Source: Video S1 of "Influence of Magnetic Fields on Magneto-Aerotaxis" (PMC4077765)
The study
The authors built a non-magnetic microscope with triaxial Helmholtz coils to study how the magnetotactic bacterium Magnetospirillum gryphiswaldense (MSR-1) responds to oxygen gradients under controlled magnetic fields. Cells are in a flat glass capillary, open to air at one end and sealed at the other; an aerotactic band is a dense population of cells gathered within the oxygen gradient.

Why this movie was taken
It illustrates the single-cell tracking at the edge of a band. According to the methods, such videos were taken in transmitted light at about 540 frames per second, two hours after sample preparation, with a 50 µT field parallel to the capillary and pointing to the sealed end. The band was placed at the far left or right of the view. No fluorescent marker is shown; coloured lines, circles and numbers are tracking overlays, whose colour code is not explained. Single panel; no scale bar or clock, playback rate not stated. Whether the oxic or anoxic side is shown is not stated.

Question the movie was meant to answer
How do individual bacteria swim near the band, in speed, direction and any changes of direction?

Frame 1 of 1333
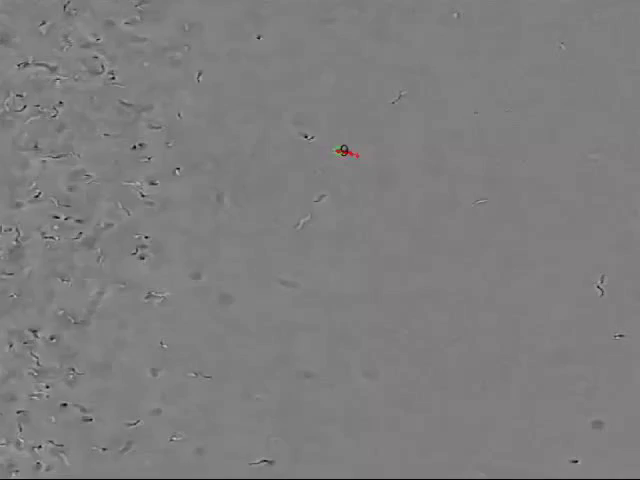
This is a population of *Magnetospirillum gryphiswaldense* sorting itself along an oxygen gradient. In other work, each helical cell carries a flagellum at each pole and a chain of magnetite-filled magnetosomes that acts as a compass needle, passively turning the body along the field. The field therefore supplies an axis, while oxygen sensing through chemotaxis signalling biases when the flagellar motors switch rotation, so a cell can back up without turning around. Oxygen diffuses in from the open end and the cells respire it, which steepens the gradient; this microaerophile gathers where oxygen is low but not absent.

Two hours after loading, the band is already established: cells crowd at one side, thin out over a short distance, and only scattered individuals occupy the water beyond. Many resolved bodies are wavy, as expected of spirilla, and those near the band lie often, but not uniformly, along the presumed capillary axis, so alignment at 50 µT looks partial. Blurred cells are probably swimming above or below the focal plane.

One cell outside the band carries a short track. Following such cells will test whether they reverse and return to the band. One frame cannot show speed or heading, nor whether this side is oxic or anoxic.

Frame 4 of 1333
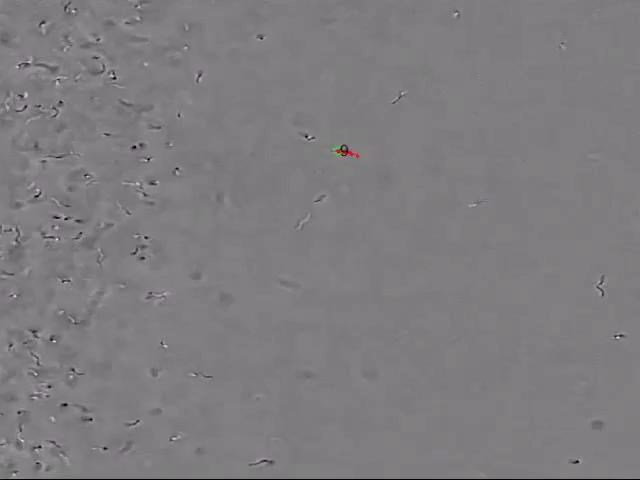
The band edge is essentially unchanged: the crowded side stays crowded, and no cell has clearly entered or left it. If successive movie frames are successive camera frames at about 540 per second, only some 6 ms have passed. A bacterium swimming at tens of micrometres per second would cover just a fraction of its body length, so a stable band here says little about how the cells are held there.

The clearest change is in a lone cell well outside the band, whose body goes from a smooth arc to a more broken outline and shifts slightly bandward. This probably reflects its helical body rotating against the torque of its flagella, which presents a different face of the helix, though tilt or a change in focus could look similar. The shift is too small to call a return to the band. The tracked cell has not measurably moved, so no reversal can be read yet.

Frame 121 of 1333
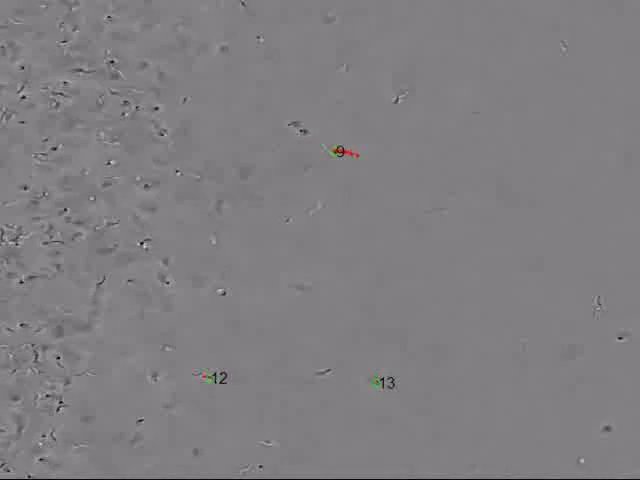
The band keeps its shape while its members move: near the edge the cells have clearly rearranged, yet the drop in density sits where it did. The edge is thus a standing population that individuals move through, rather than a fixed aggregate. If movie frames match camera frames, about 0.2 s has passed.

Outside, motility is very uneven. One untracked cell travels roughly two body lengths toward the band, fading as it goes, so it is probably also leaving the focal plane. Its pace would suit flagellar swimming at tens of micrometres per second. Cell 9 has edged only slightly bandward, and cell 12, present before its label appeared, has crept a little away. Other cells change outline or come into focus almost in place; they may be stuck to the glass, swimming across the focal plane, or pausing between motor reversals.

No cell shows a clear reversal yet, so bandward movement by one cell cannot establish an aerotactic return.

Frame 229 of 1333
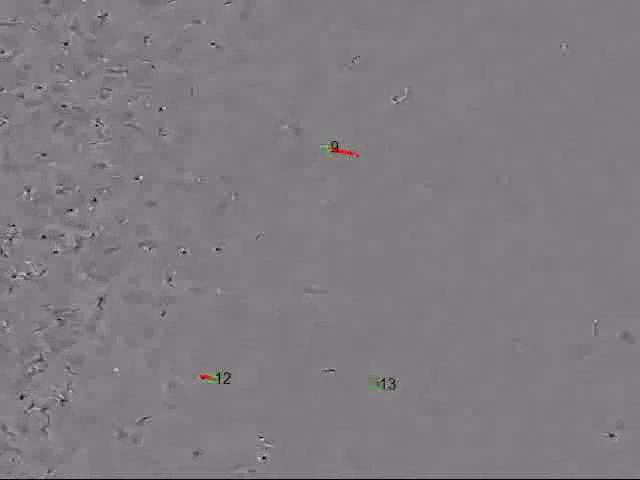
Cell 12 now gives the first sign of a reversal. It edges toward the band, pauses, then backs away past its earlier position before slowing again, all within about a body length and apparently without a U-turn. If movie frames match camera frames, this takes about 0.2 s. Switching of the flagellar motors at both poles could produce it, swapping which end leads while the magnetosome chain keeps its axis. A cell tethered to the glass and rocking could look similar, so I would not yet call this an oxygen response, especially as its last move is away from the band.

Cell 9 only jitters with slight bandward drift, and cell 13 stays put. Far outside, an untracked cell moves about a body length along its own long axis, which lies across the presumed field axis. At 50 µT, magnetic torque evidently does not keep every cell aligned.

The band edge holds its position while cells within it keep rearranging.

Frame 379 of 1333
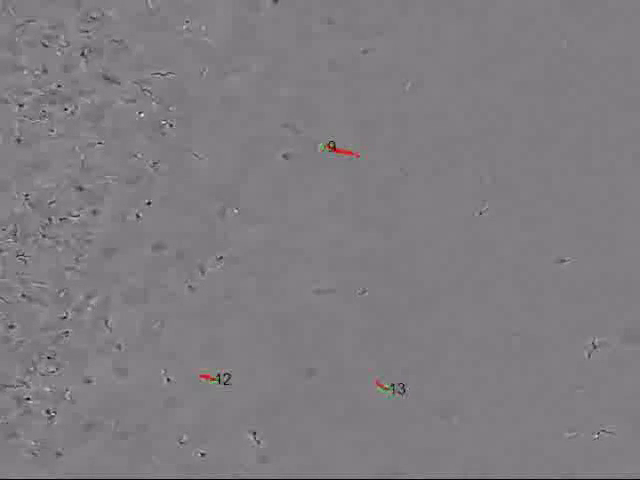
The cells just outside the band move in both directions over this interval, so the edge shows two-way traffic without a mass return. One untracked cell between 12 and 13 glides about a body length bandward while blurring, probably leaving the focal plane. Another comes into focus farther out and drifts obliquely bandward, while a third slides away from the band roughly along the presumed field axis. The field supplies an axis without forcing a single heading, as expected when motor direction decides which end leads.

Cell 12 weakens the case for its earlier reversal: it again shifts slightly bandward and returns to almost the same place. Repeated rocking favours a surface-tethered cell, although rapid motor switching remains possible. Cell 9 likewise moves slightly outward, then back. Cell 13, previously still, now creeps obliquely away from the band by less than a body length.

The density drop stays put as its members rearrange. These short, mixed displacements do not yet show an oxygen-triggered reversal.

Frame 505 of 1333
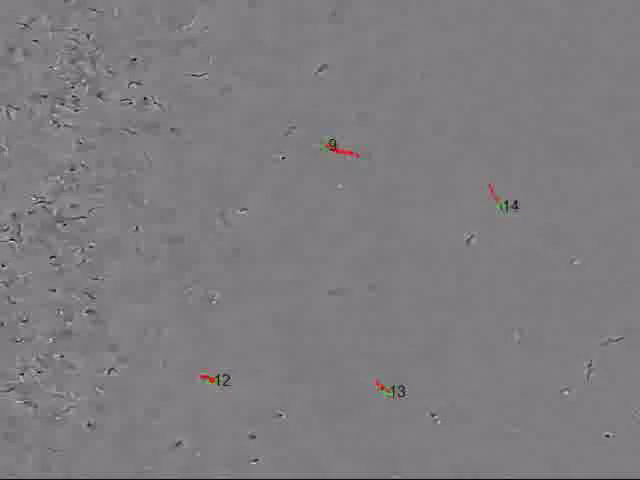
One cell at the band's edge gives the clearest example so far of axis-guided swimming: its long body lies along the presumed field axis, and it slides outward by about a body length or more without turning. The compass would hold such a cell in line while its flagella push it along. Its run takes it away from the band, with no reversal yet.

Farther out, newly labelled cell 14 hardly moves at first, then speeds up, travelling about a body length mostly across that axis and slightly outward. A neighbour also moves crosswise but bandward, and several other loose cells shift the same crosswise way. Swimming by poorly aligned cells could do this, but their shared direction suggests slow fluid drift may contribute. Cells 9, 12 and 13 barely move, which would fit attachment to the glass, so cell 14's track should not yet be read as an oxygen-guided path.

The band edge holds.

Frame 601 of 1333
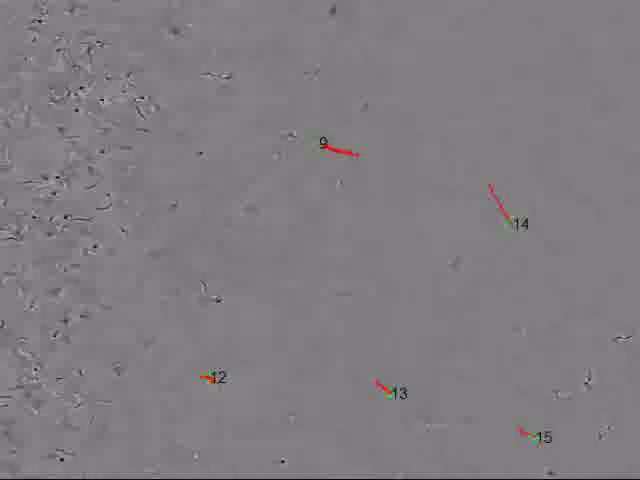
Cell 14 keeps to the same oblique line, moving outward by about another body length at a fairly steady pace, while its neighbour travels obliquely bandward. Both share a crosswise component, but they move in opposite directions along the presumed field axis, and cell 9 drifts bandward with little sideways motion. One uniform flow cannot explain all of this; weak swimming, or slow flow that varies with depth, probably contributes. Cell 9's displacements now add up to a bandward path longer than a body length, so my suggestion that it is fixed to the glass looks wrong.

The aligned edge cell continues slowly outward without turning, as expected if its magnetosome compass holds its heading, and by the end another body has come into focus just ahead of it. Newly tracked cell 15 moves outward by most of a body length with only slight jitter and no reversal. Cell 12 slips bandward by under half a body length and comes partly back, still rocking.

Between the band and cell 9's line of travel, a compact body opens almost in place into a bent, elongated form: probably a cell tipping or pivoting, or two overlapping cells.

The edge holds, and no sustained reversal toward the band is visible.

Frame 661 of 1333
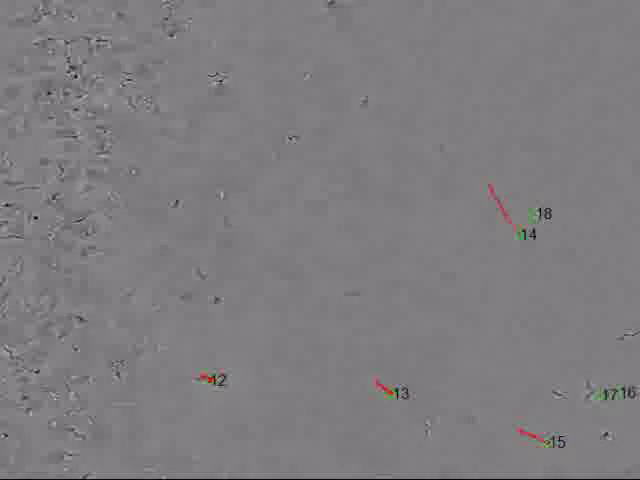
The aligned edge cell's outward run ends as it meets other cells. It closes with the body that had come into focus just ahead of it, and a third appears alongside, so by the end they overlap as one compact, crossed shape. The stall probably reflects contact, or overlap at different depths, so it does not show that the cell lost its heading. Near cell 13, a faint body lying along the presumed field axis shrinks to a spot and then appears crosswise almost in place, which suggests pivoting through an end-on pose.

Cell 15 speeds up, drifting outward by just under a body length, while 14 keeps its oblique course but slows late on. Their differing pace again argues against one uniform flow. Cell 9's track ends about a third of the way through this interval; a faint body lingers briefly at its tip and then vanishes, probably as it leaves focus, so whether it reached the band is unknown. Cell 18 emerges faintly beside 14, and 16 and 17 gain labels far outside the band.

The bent form near the band resolves into two separate bodies, favouring overlapping cells. The band edge holds, without any clear reversal.

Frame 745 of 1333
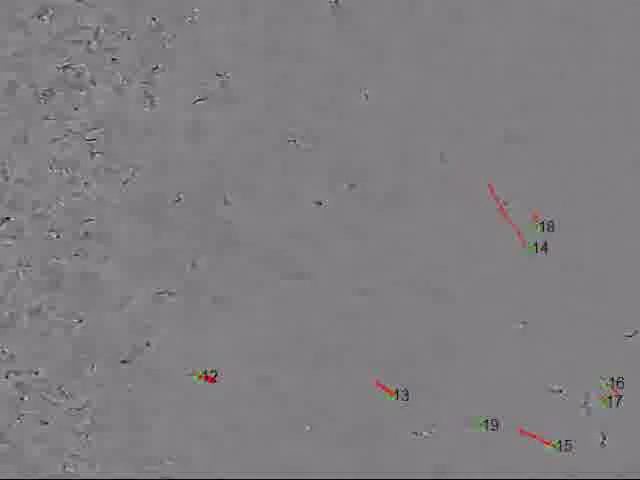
Some cells outside the band now reorient rather than travel. Near cell 13, the crosswise body swings through an oblique pose, shrinks to a spot and ends mostly along the presumed field axis, almost in place, favouring pivoting over a second cell coming into focus. If movie frames match camera frames, this takes roughly 0.1 s. With the mean moment and drag measured for this species elsewhere (PMC5472611), a 50 µT field should take about 3 s to turn a passive cell in water. Flagellar torque or wobble of the helical body is therefore likelier, though tipping in depth could mimic part of it. Beyond cell 15, another cell ends up crosswise instead, so the field is not imposing one common turn.

Cell 13 changes direction: its outward creep stops late in the interval and it starts back along the same line. Cell 15 pauses and then resumes outward. Cells 14 and 18 drift side by side, mostly across the axis, which again suggests shared slow flow, while 16 shifts obliquely bandward and 17 slightly outward. Cell 12 moves bandward over its old path, consistent with rocking or motor switching.

The cluster at the edge loosens as one body, lying near the axis, slips bandward out of it. The edge looks looser, with a few cells newly visible just outside.

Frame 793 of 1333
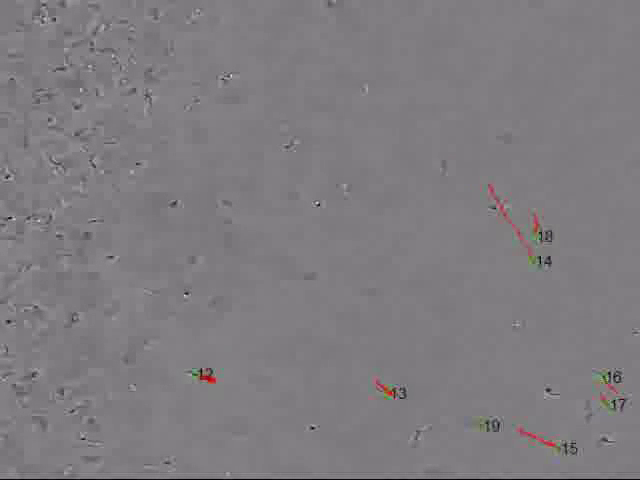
Two untracked cells outside the band undo the turns I described last time, so their bodies appear to be swinging back and forth or rotating rather than settling onto the field. The cell between 13 and 19, which had come into line with the presumed field axis, shrinks to a compact spot and then opens out steeply oblique to it, as if passing end-on to the viewer. The crosswise cell beyond 15 does the reverse and ends roughly along the axis. If movie frames match camera frames, each change takes under 0.1 s with little travel. Opposite turns in one field point to flagellar torque wobbling a helical body rather than to compass alignment.

Cell 13 keeps backing up: it has now retraced about half of its outward path without a U-turn, as motor switching could produce. Neighbours 16 and 17 separate, 16 moving obliquely bandward and 17 away, so shared flow cannot explain both. Cells 14 and 18 keep their mainly crosswise drift, 12 edges bandward and 15 outward. The band edge persists.

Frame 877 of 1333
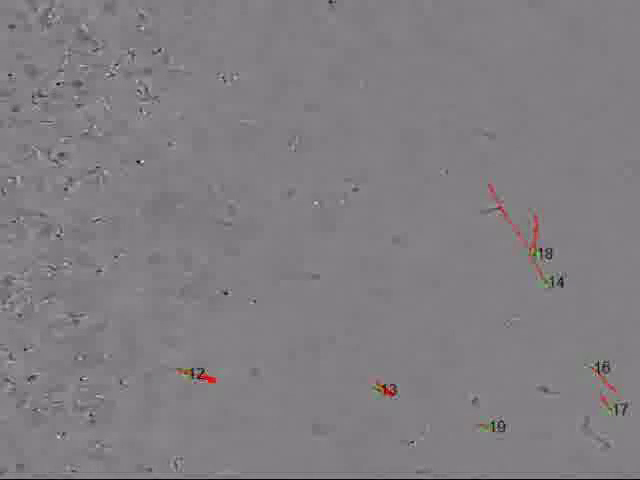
Cell 13 completes the clearest tracked reversal so far: having turned back before this interval began, it returns bandward almost to where it started and then stops. Motor switching at its two poles could do this without a U-turn. The excursion is about one body length and slow, with the return taking roughly a quarter of a second if movie frames match camera frames, so rocking on an attachment remains possible. Cell 12 pushes bandward beyond its old path. Its total range now exceeds about a body length, which weakens my tethering explanation and favours slow, back-and-forth swimming.

Cell 14 continues obliquely outward while 16 moves obliquely bandward, so shared flow alone cannot explain the bandward moves. Cell 18 stays mainly crosswise, and 15's track ends, probably because the cell left focus.

Between 14 and 19, an untracked compact body opens into an oblique, elongated one almost in place, probably tipping into the focal plane. The edge persists. Cell 13's return alone cannot show that oxygen triggered it.

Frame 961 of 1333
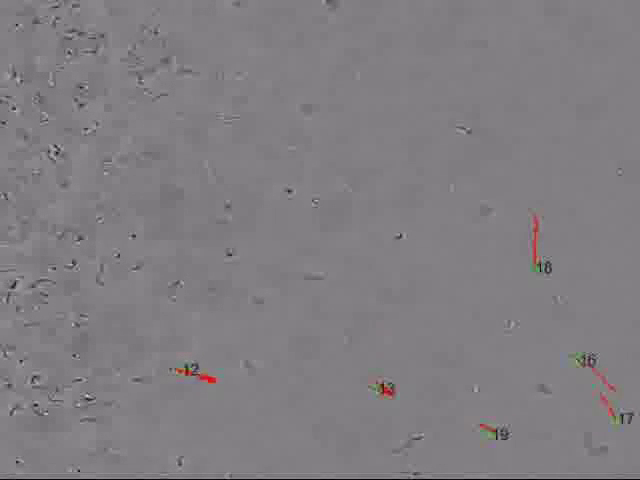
One untracked cell now makes a clear axis-guided approach to the band: well beyond the edge, between 14's old starting point and the far side of the field, it glides bandward by about a body length along the presumed field axis as it sharpens into focus. If movie frames match camera frames, this takes about 0.16 s, slow but compatible with flagellar swimming. It does not turn or reverse, so oxygen sensing is not shown as the cause.

Cells 12 and 16 also keep edging bandward, while 17 and 19 move obliquely outward, 19 rocking as it goes. Opposing paths among neighbours again suggest independent motility, even though 18 still drifts crosswise. Cell 14's track ends while a faint body remains near its tip, so it was probably lost by tracking as its contrast changed.

The cell between 14 and 19 that had opened out shrinks again nearly in place, favouring repeated wobble over a single tip into focus. The edge persists.

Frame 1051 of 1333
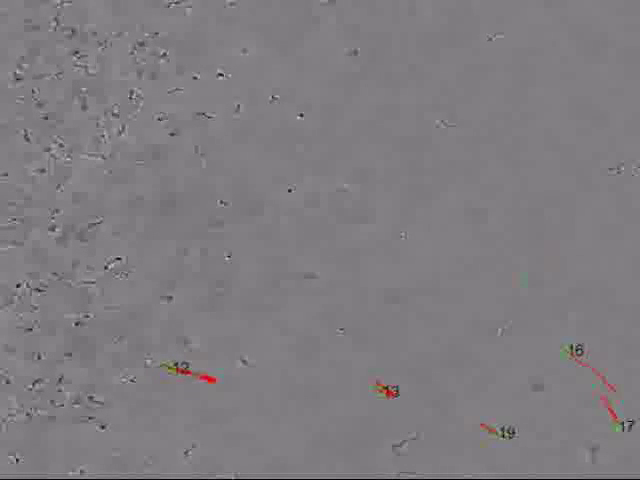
Cell 16 shows the most sustained bandward swimming among the current tracks: it keeps advancing by about three quarters of a body length without reversing. Its path, which had briefly leaned toward the presumed field axis, is steeper again and about 40° off it, so the bend looks like wandering. Magnetic torque at 50 µT should need about 3 s to turn such a cell (estimated from values in PMC5472611), far longer than this interval.

The untracked swimmer that approached the band along the axis last time barely moves at first, then slides on bandward by about a body length. Start-and-go motion suggests varying flagellar thrust, but shows neither a reversal nor oxygen sensing. Cell 12 also continues bandward.

The cell between 18 and 19 opens out, shrinks to a speck and opens again almost in place. If movie frames match camera frames, this takes about 0.1 s, which strengthens the case for repeated wobble or rotation.

Cell 18's track ends as its body fades, probably out of focus; 17 and 19 creep outward by less than half a body length, and 13, which had paused, begins to edge outward again. Several cells sharpen into view just outside the band, so its looser edge may reflect depth changes rather than dispersal.

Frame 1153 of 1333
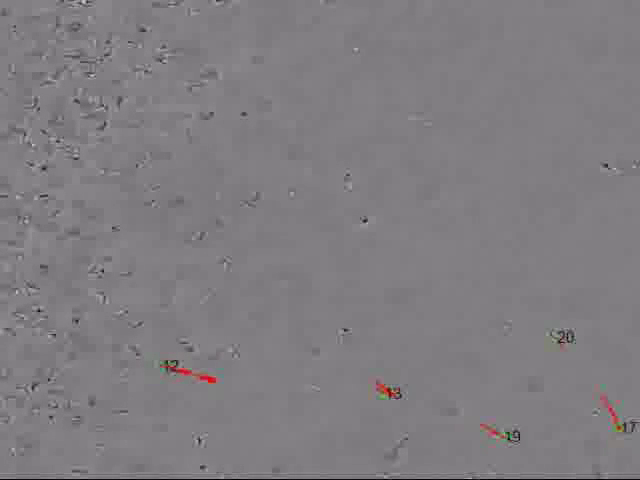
Cell 16's slow bandward swim almost certainly continues under a new label: 20 appears at the same place as 16's track ends, then creeps obliquely bandward by less than a body length, mostly late in the interval. It remains clearly off the presumed field axis.

A better-aligned example is the untracked swimmer far outside the band, seen in the last two intervals, which glides bandward by another body length as its outline blurs into faint streaks along that axis. It keeps going without reversing, as expected if its flagella push it along a steady heading, but it shows no oxygen decision. Cell 12 hesitates before edging bandward again, while 19 creeps outward and 13 and 17 hardly move.

The cell between 13 and 19 again shrinks to a spot and reopens, further supporting repeated wobble. Since it began tumbling it has also slipped bandward by more than a body length, so it is probably not fixed to the glass. The band edge persists as individual cells come into and out of focus.

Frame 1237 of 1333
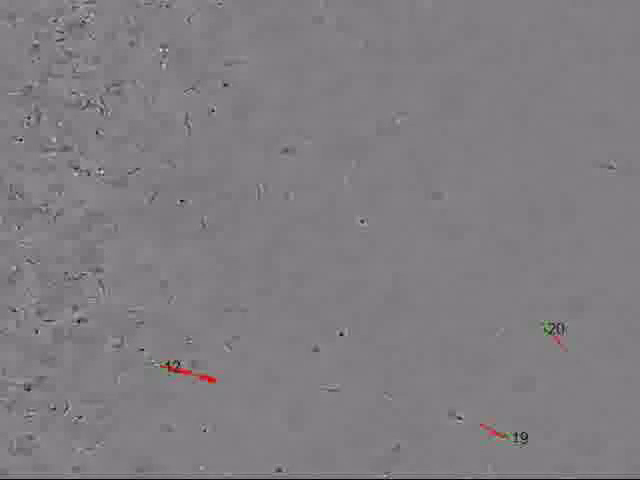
Cells outside the band keep swimming in opposite directions along the presumed field axis. The faint untracked cell far outside continues its bandward glide by about another body length. Since frame 877 it has covered more than four body lengths without reversing, the longest bandward run here. It then looks shorter and more oblique, probably as it tips or changes depth. Between 12 and 13, another untracked cell, lying along that axis, slides steadily outward by most of a body length. Opposite headings in one field fit the magnetosomes setting an axis while the flagellar motors choose which end leads.

Cell 20 also keeps its bandward course, but about midway between along and across the axis, so the compass holds it only loosely. Cell 13 creeps outward again by under half a body length before its track ends, so over the movie it has gone out, back and out once more. The track of 17 ends near the border of the view, where the cell may simply be leaving. Near the edge, one cell sharpens crosswise and stays so. Cell 12 barely moves, 19 creeps outward, and beside 19 a faint streak sharpens into a new compact body.

The band edge persists, without evidence of an oxygen-triggered decision.

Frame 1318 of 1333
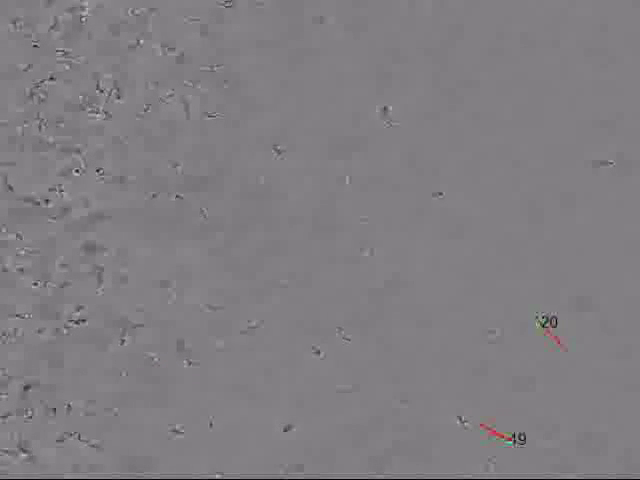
Opposite swimming persists to nearly the end of the movie. The untracked cell outward of 12's old path, lying along the presumed field axis, keeps sliding outward by most of another body length without turning. Cell 20 meanwhile continues obliquely bandward at a slow pace. This fits flagellar thrust that can point either way, with the magnetosome compass holding 20's heading only loosely. The long bandward swimmer stalls, still well short of the band, so its run ends without showing a return. Cell 12 stalls before its track ends; a body remains near its tip, so the tracker probably lost it as contrast changed, and entry into the band is not shown.

Reorientation also continues: the body newly in focus beside 19, a different cell from the one that tumbled between 13 and 19, shrinks and reopens in place. Next to the stalled swimmer a faint body sharpens into a bent, mostly crosswise form. Wobble or tipping in depth probably explains both better than compass alignment. Cell 19 barely moves.

The band edge persists. The tracks show slow, uneven, two-way motility and a few short back-and-forth moves, but no reversal that can be tied to oxygen.

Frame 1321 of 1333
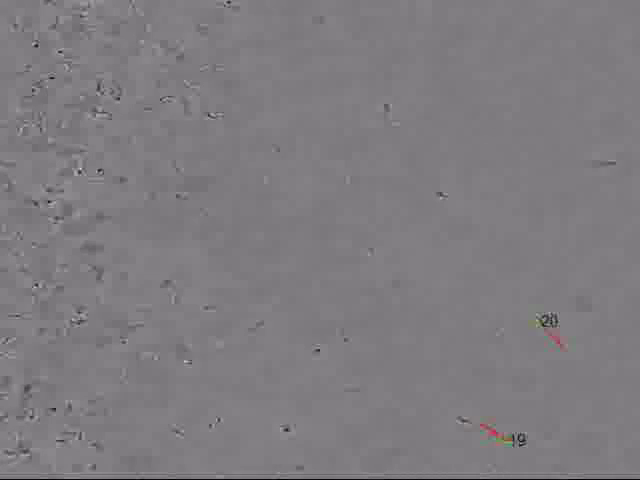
The population does not measurably redistribute here: the band edge stays put, cell 20 remains at the tip of its bandward path, and 19 holds its place. If movie frames match camera frames, only about 6 ms has passed, too short for a slow swimmer to cover much of its body length.

Body attitude cannot be timed over so short a step. The cell beside 19 goes from compact to a slimmer, oblique form in place, and two loose cells near the band also look more oblique, which would suit helical bodies counter-rotating against their flagella. But many cells change or fade together, in the band and outside it, because the compressed video redraws its picture only about every 12 frames and one redraw falls here. The new poses may therefore have built up over the preceding 20 ms or so, and some fading I earlier attributed to depth may have the same cause. No cell reverses.

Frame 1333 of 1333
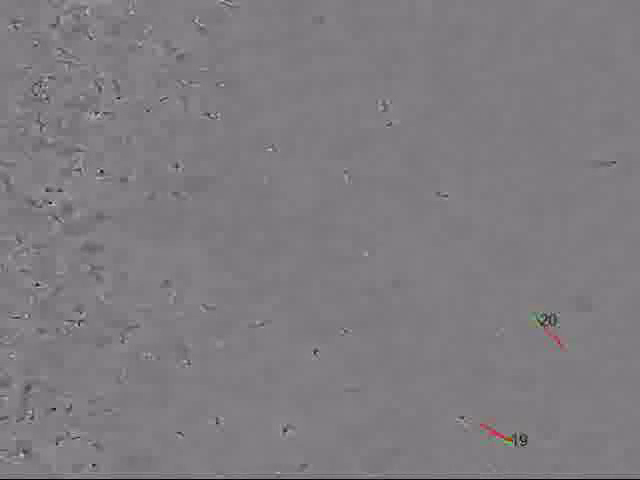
The population ends the movie as it began, with a standing band whose density drop stays put while individuals outside it move little. If movie frames match camera frames, only about 22 ms has passed. Cell 20 edges at most slightly further bandward and 19 holds its place, as expected of slow swimmers over so short a time.

Some bodies may still be rotating: a compact cell between the band and the cell beside 19 ends in a more crosswise pose almost in place. But many cells change contrast together in the last frame, another redraw of the compressed video, so a change this brief is weak evidence for rotation.

Overall, the visible cells show slow, uneven, two-way motility with loose alignment. Motor switching could explain the few short reversals, but none can be tied to oxygen, so these tracks leave open how individuals maintain the band.

